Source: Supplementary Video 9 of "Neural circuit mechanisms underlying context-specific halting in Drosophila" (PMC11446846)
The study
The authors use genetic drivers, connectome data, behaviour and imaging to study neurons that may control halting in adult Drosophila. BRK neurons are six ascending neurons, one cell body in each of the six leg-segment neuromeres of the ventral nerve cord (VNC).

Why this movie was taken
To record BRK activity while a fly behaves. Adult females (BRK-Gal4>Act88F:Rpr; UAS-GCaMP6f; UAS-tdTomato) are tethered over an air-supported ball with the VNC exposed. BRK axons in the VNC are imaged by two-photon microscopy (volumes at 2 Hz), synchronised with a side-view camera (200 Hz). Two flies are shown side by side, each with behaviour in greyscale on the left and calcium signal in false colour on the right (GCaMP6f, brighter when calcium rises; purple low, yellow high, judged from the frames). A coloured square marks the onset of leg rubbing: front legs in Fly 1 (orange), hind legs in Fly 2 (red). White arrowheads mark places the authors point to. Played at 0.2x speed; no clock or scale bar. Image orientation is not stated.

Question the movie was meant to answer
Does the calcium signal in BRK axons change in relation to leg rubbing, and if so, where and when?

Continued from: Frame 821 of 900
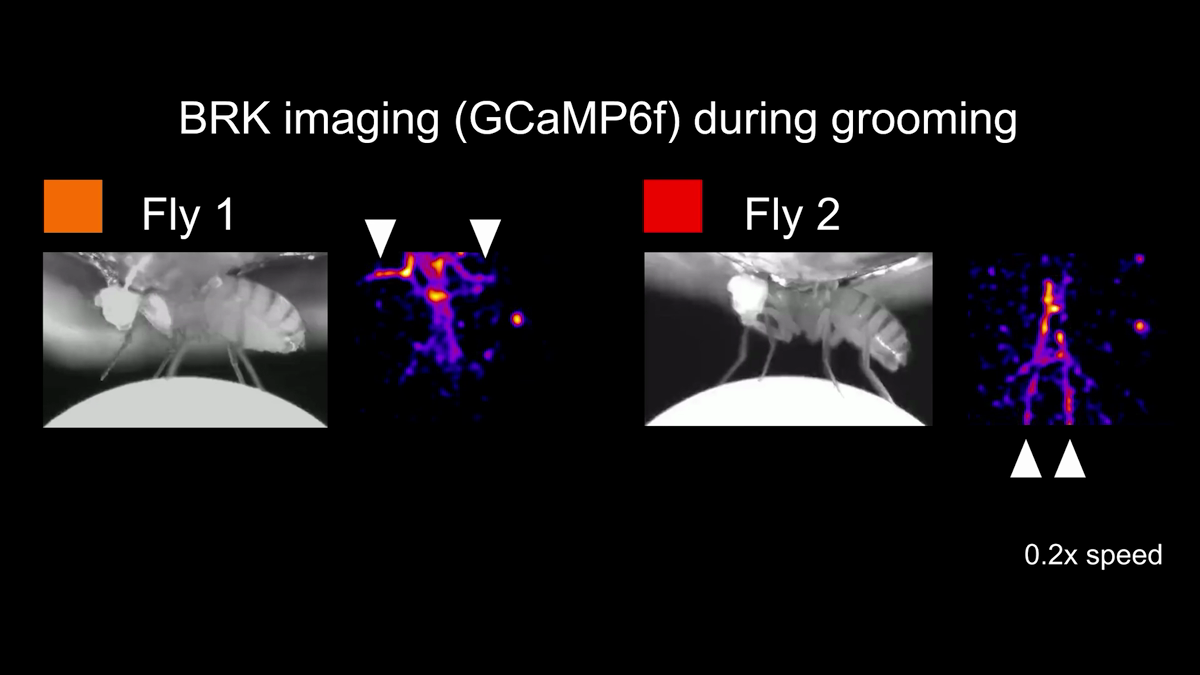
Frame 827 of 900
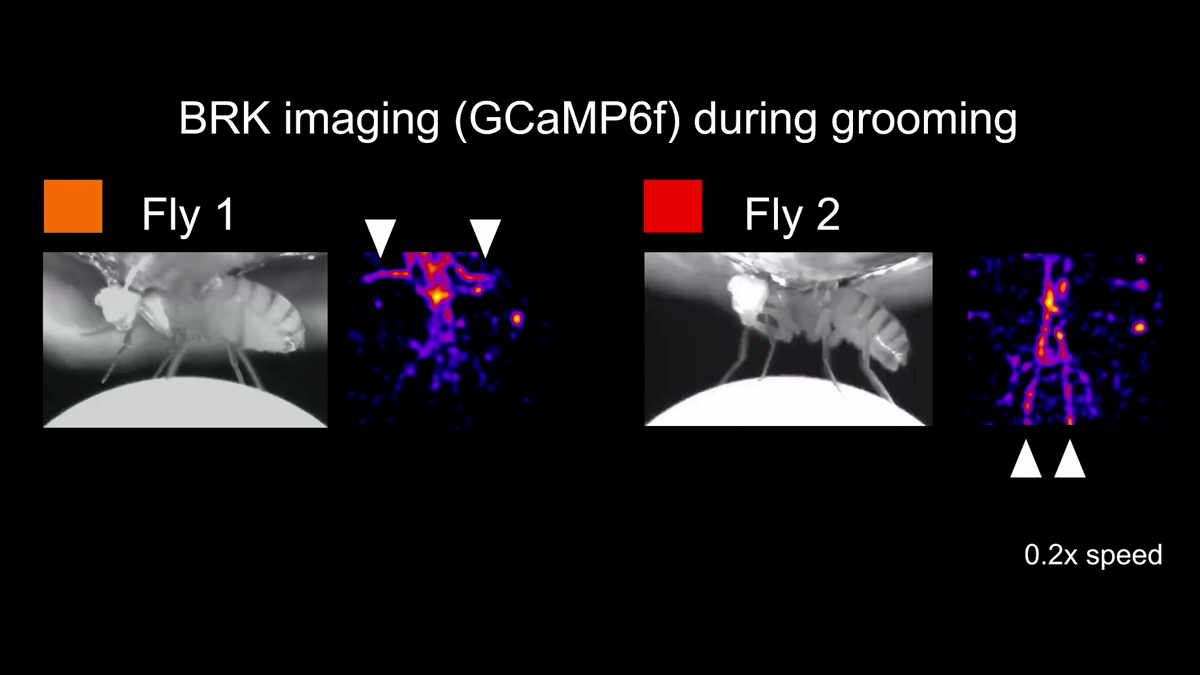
BRK activity in Fly 1's front-leg axons becomes more even between the two sides as its front legs stay off the ball beneath the head. The calcium volume has refreshed: the leading arrowed branch loses its hottest stretch, while its partner brightens along its length, and a small spot on the fine process just behind that partner brightens too. The imbalance I followed over two volumes was therefore not fixed. BRK drive may shift between sides as the fly moves between sweeps, rubs and pauses, though the many movements blurred into each volume prevent a match. Small tissue movements remain possible, since the posterior processes also become patchier. Both branches still carry signal in the eighth volume since onset, at roughly a third of their peak but clearly above their level before rubbing, so front-leg BRK activity appears to outlast individual strokes.

Fly 2 stands still with hind branches near their low level: one gains beads, the other changes mainly in where it is brightest. Its midline tract becomes more continuous, but without a paired hind-branch rise or leg movement, this does not indicate renewed rubbing-related recruitment.

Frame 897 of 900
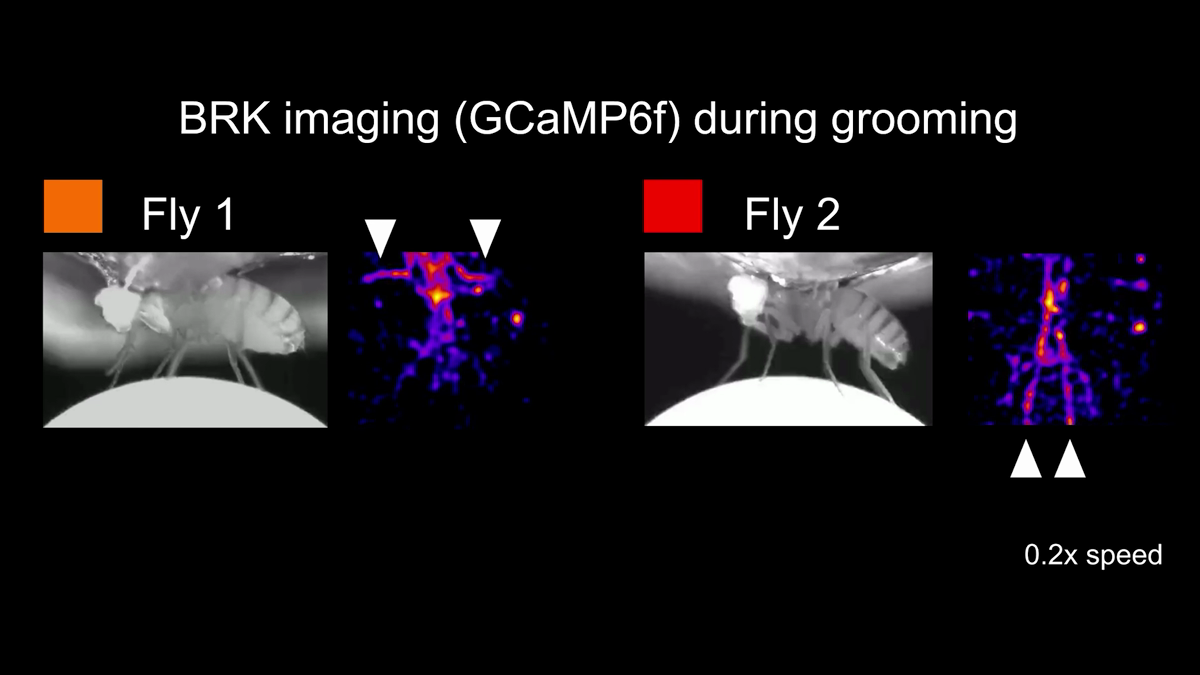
Fly 1 slows its front-leg grooming and nearly stops, while Fly 2 goes on standing. Early in the interval, Fly 1's forward front leg lowers from its reach and the other drops until its foot appears to meet the ball. The pair then stays almost still, with the forward foot off the ball and no head sweep. This could be the bout ending or a longer pause, since the same posture, one foot on the ball and the other held beside it, followed frame 751 and gave way to another head sweep. The middle and hind feet stay planted, so slowing the front legs does not release stepping.

BRK calcium has not refreshed in either fly, so whether front-leg axons fall silent here, as hind-leg axons dimmed after rubbing in Fly 2, is untested. Overall, BRK signal rose around rubbing onset mainly in the matching segment, and in Fly 1 it was highest during sustained rubbing. Fly 2's decline links it to rubbing more than to standing, but two single bouts at 2 Hz cannot establish lead or cause.

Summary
BRK neurons are ascending cells, one per leg neuromere, described in the study as a brake on stepping. The calcium picture shows twelve volumes at 2 Hz, so the movie spans about 6 s. Before rubbing, Fly 1 stood and then walked for about a third of a second (from about frame 185). Fly 2 walked between brief pauses. Both flies planted their supporting legs shortly before rubbing. BRK signal stayed low at Fly 1's arrowed sites and patchy at Fly 2's, where one paired rise (frame 151) did not last.

By frame 301 both flies had begun rubbing, and the arrowed branches brightened. Fly 1's front-leg branches rose most between frames 301 and 377 and peaked at 451. Fly 1 then turned from rubbing to probable head sweeps (about frame 467), and its signal eased at frame 527, halved by 601, and afterwards fluctuated above its starting level through interleaved sweeps, rubs and pauses. Fly 2's hind-leg branches peaked at frame 377, dimmed at frame 451, and fell further after rubbing ended near frame 465. Fly 2 then stood still with low signal. Supporting feet stayed planted throughout both grooming bouts, as expected if stepping is suppressed.

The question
Yes: BRK calcium rises with rubbing, most strongly in branches matching the rubbing leg pair. Frames 227, 301 and 377 show the rise in both flies; frames 527 to 677 show Fly 2's low signal while it stands, which links the signal to rubbing more than to immobility.

The movie answers clearly that signal changes and partly where, because image orientation is not stated and each fly shows one leg pair. It answers "when" only coarsely: each volume covers about half a second, and the marker comes on with a new volume, so whether calcium leads rubbing, follows it, or starts with the halt just before it is unresolved. Focus shifts remain possible, since no tdTomato reference is shown, although branches and neighbouring processes do not all change together. Two single bouts cannot establish cause.

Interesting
1. BRK signal is highest in the segment whose legs rub, while the other legs stay planted. BRK cells might brake other segments through ascending output, or stiffen some joints of the rubbing legs. The pattern is fairly sure, the mechanism a guess. The study's Supplementary Video 11 supports a segment-specific role: in decapitated flies with front BRK cells silenced, front grooming is labelled destabilised and hind grooming stable. Since those flies have no brain, output within the cord probably matters. Tracking all leg joints in that test, alongside connectome targets, would show which legs give way.

2. Fly 2's hind-leg signal dims at frame 451 while its legs still appear to rub, then stays low during standing. BRK drive may fall before a bout ends, and quiet standing may need little of it. Confidence is low for the early fall, moderate for standing. Faster, tdTomato-normalised imaging aligned to many bout ends and spontaneous stops would test both.

3. Fly 1's signal is highest while its front legs rub and falls once head sweeps begin; its two branches are then unequal in some volumes (clearly at frames 677 and 751) and even in others (827). Rubs may recruit BRK more than sweeps, and the two cells may be driven separately. Confidence is low, because adaptation, bleaching or tilt could contribute. Faster bilateral imaging with views of both front legs, sorted by rub and sweep, would test it.

